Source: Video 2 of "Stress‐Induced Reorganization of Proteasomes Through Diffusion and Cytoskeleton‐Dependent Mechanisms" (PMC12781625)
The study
The authors film fluorescently tagged proteasomes in living human cells and test how their location and motion respond to stress, including alpha-synuclein protein delivered into the cytosol through a nanopipette.

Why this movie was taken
It belongs to a set of single-cell injections comparing different injected materials (alpha-synuclein aggregates, alpha-synuclein monomers, buffer). Here the material is alpha-synuclein monomers (1.4 µM in PBS in the pipette). The cells are HEK293A, gene-edited so that PSMD14, a subunit of the 19S regulatory particle of the proteasome, carries eGFP; some copies remain untagged. Green is therefore PSMD14-eGFP. The pipette enters the cell and a 10 s voltage pulse expels its contents, after which it is withdrawn. Imaging is by inclined-sheet illumination (HILO). Single panel. The injection site and moment are not marked in the first and last frames; frame interval, total duration and scale are not stated. The file has many repeated frames (1461 frames).

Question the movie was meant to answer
Does the distribution of the proteasome signal in the cell change after monomers are injected, and if so, when and where?

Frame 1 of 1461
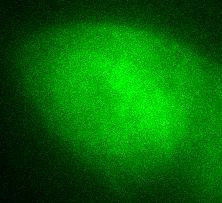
This HEK293A cell carries out much of its regulated protein degradation with 26S proteasomes, each a 20S proteolytic barrel capped by one or two 19S regulatory particles. The 19S particle recognises ubiquitinated proteins, unfolds them and feeds them into the barrel, while PSMD14, its deubiquitinase, cuts off the ubiquitin chain. The eGFP tag therefore reports where 19S-containing complexes are, not how active they are, and untagged copies stay invisible.

The experiment challenges this pool with alpha-synuclein monomers. From other work, these are disordered and soluble, and can be degraded by proteasomes, whereas aggregates can resist or impair them. Monomers thus test whether soluble protein, or the injection itself, is enough to relocate proteasomes.

For now the proteasomes appear dispersed through the cell, as expected of a mostly mobile pool: the signal is continuous, with no distinct foci. It is not uniform, however. A broad, soft-edged band of stronger PSMD14-eGFP crosses the cell's middle and fades toward its margins. This could be nuclear or perinuclear enrichment, since proteasomes occupy both nucleus and cytosol, but greater cell thickness or uneven illumination could contribute, and no nuclear boundary is clear. With no pipette visible, I take this as the provisional baseline; a neighbouring cell probably adds the signal at the lower right.

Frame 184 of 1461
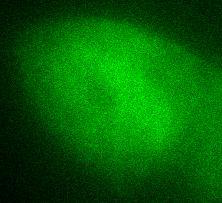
The cell is briefly disturbed early in this interval, and this is the best candidate for the pipette's entry and pulse. All signal is missing around frames 16 to 19, a break in imaging and not a loss of proteasomes, because the cell returns unchanged. Then, by frame 28, two or three poorly labelled patches open on the band's inner flank, beyond the pocket. PSMD14-eGFP in the deepest one falls by about 17% relative to the rest of the cell. One outer margin bulges slightly at the same time. The state holds until about frame 58, partly reverses at once, and has faded by about frame 150.

A local dip that comes and goes this way fits cytoplasm being pressed or displaced by the pipette or its jet, or a shift of the focal plane. No other region gains signal to match, and no focus forms, so proteasomes moving to a new site is less likely. The pipette itself is never seen, so injection remains an inference.

The pool otherwise keeps its dispersed arrangement. The band holds its orientation, which fits a standing feature of the cell, and the pocket beside it stands out a little more than at the start, perhaps an organelle or nucleolus that partly excludes proteasomes. The cell is about 8% dimmer, most simply through bleaching.

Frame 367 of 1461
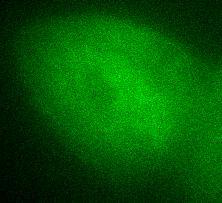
The proteasome pool stays dispersed, with no lasting focus or new gathering of PSMD14-eGFP and no further abrupt disturbance. If the early transient was the injection, the cell is now in its first period after monomer delivery and shows no local recruitment.

What does change is the cell's shape. The free margin on the band's outer side keeps advancing, by about 5% of the cell's width since the start, while the opposite margin stays nearly in place. The cell is therefore probably spreading or flattening on that side, because a simple shift of the whole cell would move both margins together. The band and pocket move much less than the advancing margin. The persistence of the pocket keeps a standing structure that partly excludes proteasomes, perhaps an organelle or nucleolus, more likely than a passing change of focus, though a thinner region would look similar.

PSMD14-eGFP dims by about a tenth in the band and the surrounding cell alike, which fits bleaching, since recruitment would raise one place at the expense of others. The neighbouring cell dims by only about 3%, so bleaching may be uneven across the field or the neighbour may be gaining signal in some other way.

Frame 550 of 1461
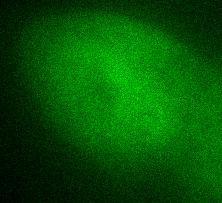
The cell's proteasome pool has not gathered anywhere: PSMD14-eGFP still forms no foci, and the central band and the poorly labelled pocket beside it both persist. The band's far end varies between successive images but keeps the same strength relative to the cell, so proteasomes are not leaving the band.

The free margin on the band's outer side continues to advance, and the cytoplasm behind it brightens by about 4% relative to the rest of the cell. More cell thickness entering the light sheet as the cell changes shape would explain this more simply than recruitment, because the gain is broad and follows the margin.

Individual proteasomes could still be diffusing quickly within this steady pattern, because exchange between equally labelled regions would not show. The stability therefore argues only against net recruitment or large-scale redistribution. The cell dims by about 6%, with a pause in the first half of the interval, which fits bleaching partly offset by small focus or shape changes. No second disturbance like the early one occurs, so any delivery probably came before this interval.

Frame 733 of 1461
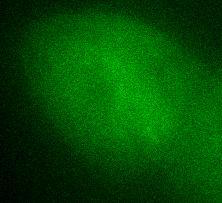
The cell keeps its proteasomes dispersed through this interval, with no compact focus of PSMD14-eGFP. The central band looks fainter only because the whole cell dims by about 13%: its middle stretch stays near 1.3 times the cell's average from start to end. Band and surroundings losing signal in proportion is what bleaching predicts, and it argues against proteasomes leaving the band. The far end gains about 2% relative to the cell, too little and too diffuse to call recruitment.

The poorly labelled pocket stays in place beside the band, so the cell's internal layout seems undisturbed. The contact with the neighbouring cell is changing, however. The central cell's margin there begins to draw in while the neighbour's signal reaches further along it, and the free margin on the opposite flank of the band hardly moves now. Because the change is confined to the contact, it fits the two cells reshaping against each other better than a shift in focus or stage.

If monomers entered during the early disturbance, the cell has gone several hundred frames without a visible change in where its proteasomes are.

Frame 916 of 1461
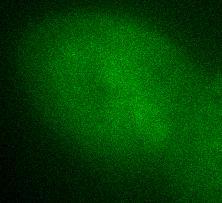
The cell still holds its proteasomes in a dispersed pool, with no PSMD14-eGFP focus forming. The band looks patchy in single images, but these patches do not carry over from one image to the next, so they are image noise and do not show proteasomes gathering. Averaged over many images, the band keeps its width, and only its balance shifts: the far end gains about 2% relative to the cell and the upper end loses about 1%. A slight tilt or change in cell thickness would be enough to do this.

Signal falls by about 14% across band and surrounding cell, with a short plateau in the first half, which fits bleaching with small focus or illumination changes. The neighbouring cell loses less, about 9%, and extends further along the contact while the central cell's margin there draws in, so part of its retained signal is probably cell material moving into view.

The poorly labelled pocket stays beside the band, which keeps a standing, partly proteasome-excluding structure plausible. A soluble monomer would probably spread quickly through the cytosol, so delivery need not leave a lasting mark in this channel, and the early disturbance remains the only candidate for it.

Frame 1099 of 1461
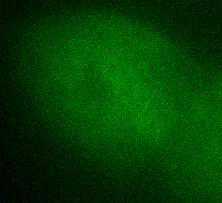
The cell's proteasomes remain a dispersed pool, and no focus forms, whereas proteasomes held at a binding site should keep PSMD14-eGFP raised in one place. The band does change shape slowly. Its upper end weakens by about 2% to 3% relative to the cell, so the strongly labelled region becomes about a tenth shorter and lies a little steeper, while its middle and far end hold their level.

The poorly labelled pocket lengthens by about a tenth over the same interval into an elongated trough along the band's inner flank, reaching toward the band's weakening upper end. Because the two changes are gradual and adjacent, a standing structure that partly excludes proteasomes is probably turning or stretching as the cell changes shape. A thinner part of the cell or a slow focus change could look the same, so I would not read it as proteasomes newly leaving that region.

The signal dims by about 9% in the cell as a whole, again fitting bleaching with minor focus changes. If monomers entered during the early disturbance, they have caused no visible gathering of proteasomes. Changes in proteasome activity or in single-particle motion could go unseen here.

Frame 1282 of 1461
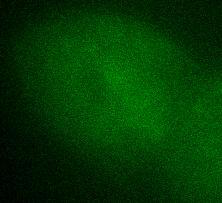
The cell's proteasomes remain a dispersed pool, and no gathering of PSMD14-eGFP lasts. Averaged over neighbouring images, the band's upper end, middle and far end all hold their level relative to the cell, and the trough stays on the band's inner flank, so the cell's internal layout appears intact. The cell dims by a further tenth, band and surroundings together, consistent with bleaching.

The neighbouring cell loses only about half as much and, by about frame 1200, has become as bright as the central cell's average. It is also still extending along the contact. Its retained signal probably combines movement into view with weaker bleaching, though a real loss of labelled proteasomes from the central cell is not excluded. A faint raised patch appears in the neighbour from about frame 1230, too weak to call a focus.

If monomers are inside, the central cell's steadiness is plausible: a small, soluble protein would probably dilute through the cytosol and engage proteasomes one molecule at a time, whereas an aggregate could offer many binding sites in one place. The movie does not test that directly, and small or transient proteasome assemblies could be lost in this diffuse signal.

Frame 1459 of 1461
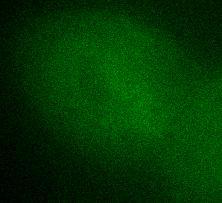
The cell ends the movie with its proteasomes still in a dispersed pool: PSMD14-eGFP forms no lasting focus, and the central band and the trough on its inner flank remain beside each other. The band's upper part dips by about 2% near the middle of the interval and recovers, so nothing moves along the band for good. The cell loses a further 5% of its signal and ends at about 45% of its starting level, again fitting bleaching, while the neighbouring cell keeps about 70% of its own.

The movie therefore shows no large, sustained redistribution of 19S-containing complexes. The one abrupt change was the early, reversible opening of poorly labelled patches. If that was the injection, the cell recovered its earlier pattern and kept it. The simplest reading is that the monomers stayed soluble and spread out, so any proteasomes that engaged them did so without collecting in one place. That remains a guess, since neither the monomers nor the pipette is visible. Proteasomes could also have changed activity or motion without altering this pattern, and only the aggregate and buffer injections can show whether its steadiness is specific to monomers.

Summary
Proteasomes with a 19S cap recognise, unfold and degrade ubiquitinated proteins, and PSMD14 removes the ubiquitin chain during this process. PSMD14-eGFP shows where 19S-containing complexes are, but not their activity, and untagged copies are unseen. This HEK293A cell keeps a dispersed pool throughout, with a stronger central band and a poorly labelled pocket beside it. One abrupt event occurs. After a break in imaging around frames 16 to 19, poorly labelled patches open on the band's inner flank by frame 28, with a local fall of about 17%, hold until about frame 58 and fade by about frame 150. This is probably the pipette and pulse pressing on or displacing cytoplasm, or a focus shift at that moment. Afterwards the cell dims to about 45% of its starting signal, but the middle of the band stays near 1.3 times the cell's average, as bleaching predicts. Late in the movie the pocket lengthens into a trough and the band's upper end weakens slightly as the cell changes shape. No lasting focus forms. In other work, alpha-synuclein monomers are loosely structured and can enter the 20S barrel, and unlike oligomers they do not impair it (PMC5854577). Monomers that dilute through the cytosol and engage proteasomes singly could therefore leave no visible gathering.

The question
The distribution changes briefly and locally at frames 28 to 58, on the band's inner flank, and then returns to its earlier pattern. I saw no sustained redistribution and no recruitment into foci. The early event is the best candidate for injection. It lasts eleven successive images, and Supplementary Video 4 of the same set shows a dark gap followed by a step of the same length. If that step is the 10 s pulse, images are about 1 s apart and the movie lasts about 8 minutes, but neither interval nor pulse is marked. Foci would probably have been noticed if they stood about 30% above their surroundings. In Supplementary Video 1, foci of that strength appear by about frame 540 and grow brighter later. Weaker or briefer assemblies could be missed in this more diffuse signal. The material in those companion movies is not labelled in the files, so whether the steadiness is specific to monomers still needs the identified aggregate and buffer movies.

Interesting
First, the early patches are local and reversible, with no matching gain elsewhere. They may be cytoplasm displaced by the pipette or its jet, an organelle brought into focus, or a brief local dilution of proteasomes. I am sure they occur, moderately sure they mark the injection, and unsure of the mechanism. An inert dye in the pipette, a second cytosolic marker and a recorded voltage trace would separate these.

Second, the neighbouring cell keeps about 70% of its signal while the central cell keeps 45%, and matches the central cell's average by about frame 1200. It also extends along the contact as the central cell's margin draws in there, mainly between frames 550 and 900, so part of the difference is probably movement. Uneven bleaching is likely too, and loss or dilution of labelled proteasomes in the central cell is possible. I am sure of the difference, not its cause. Uninjected pairs under the same illumination would test this.

Third, the cell's free margin on the band's outer side advances by about 8% of the cell's width, mostly before frame 550, while the opposite margin stays within about 2%. The cell is probably spreading or relaxing on that side, possibly after being pressed, since whole-cell drift would move both margins. Focus drift could contribute, and confidence is moderate. A membrane marker and z-stacks, with buffer-injected and untouched cells, would test it.

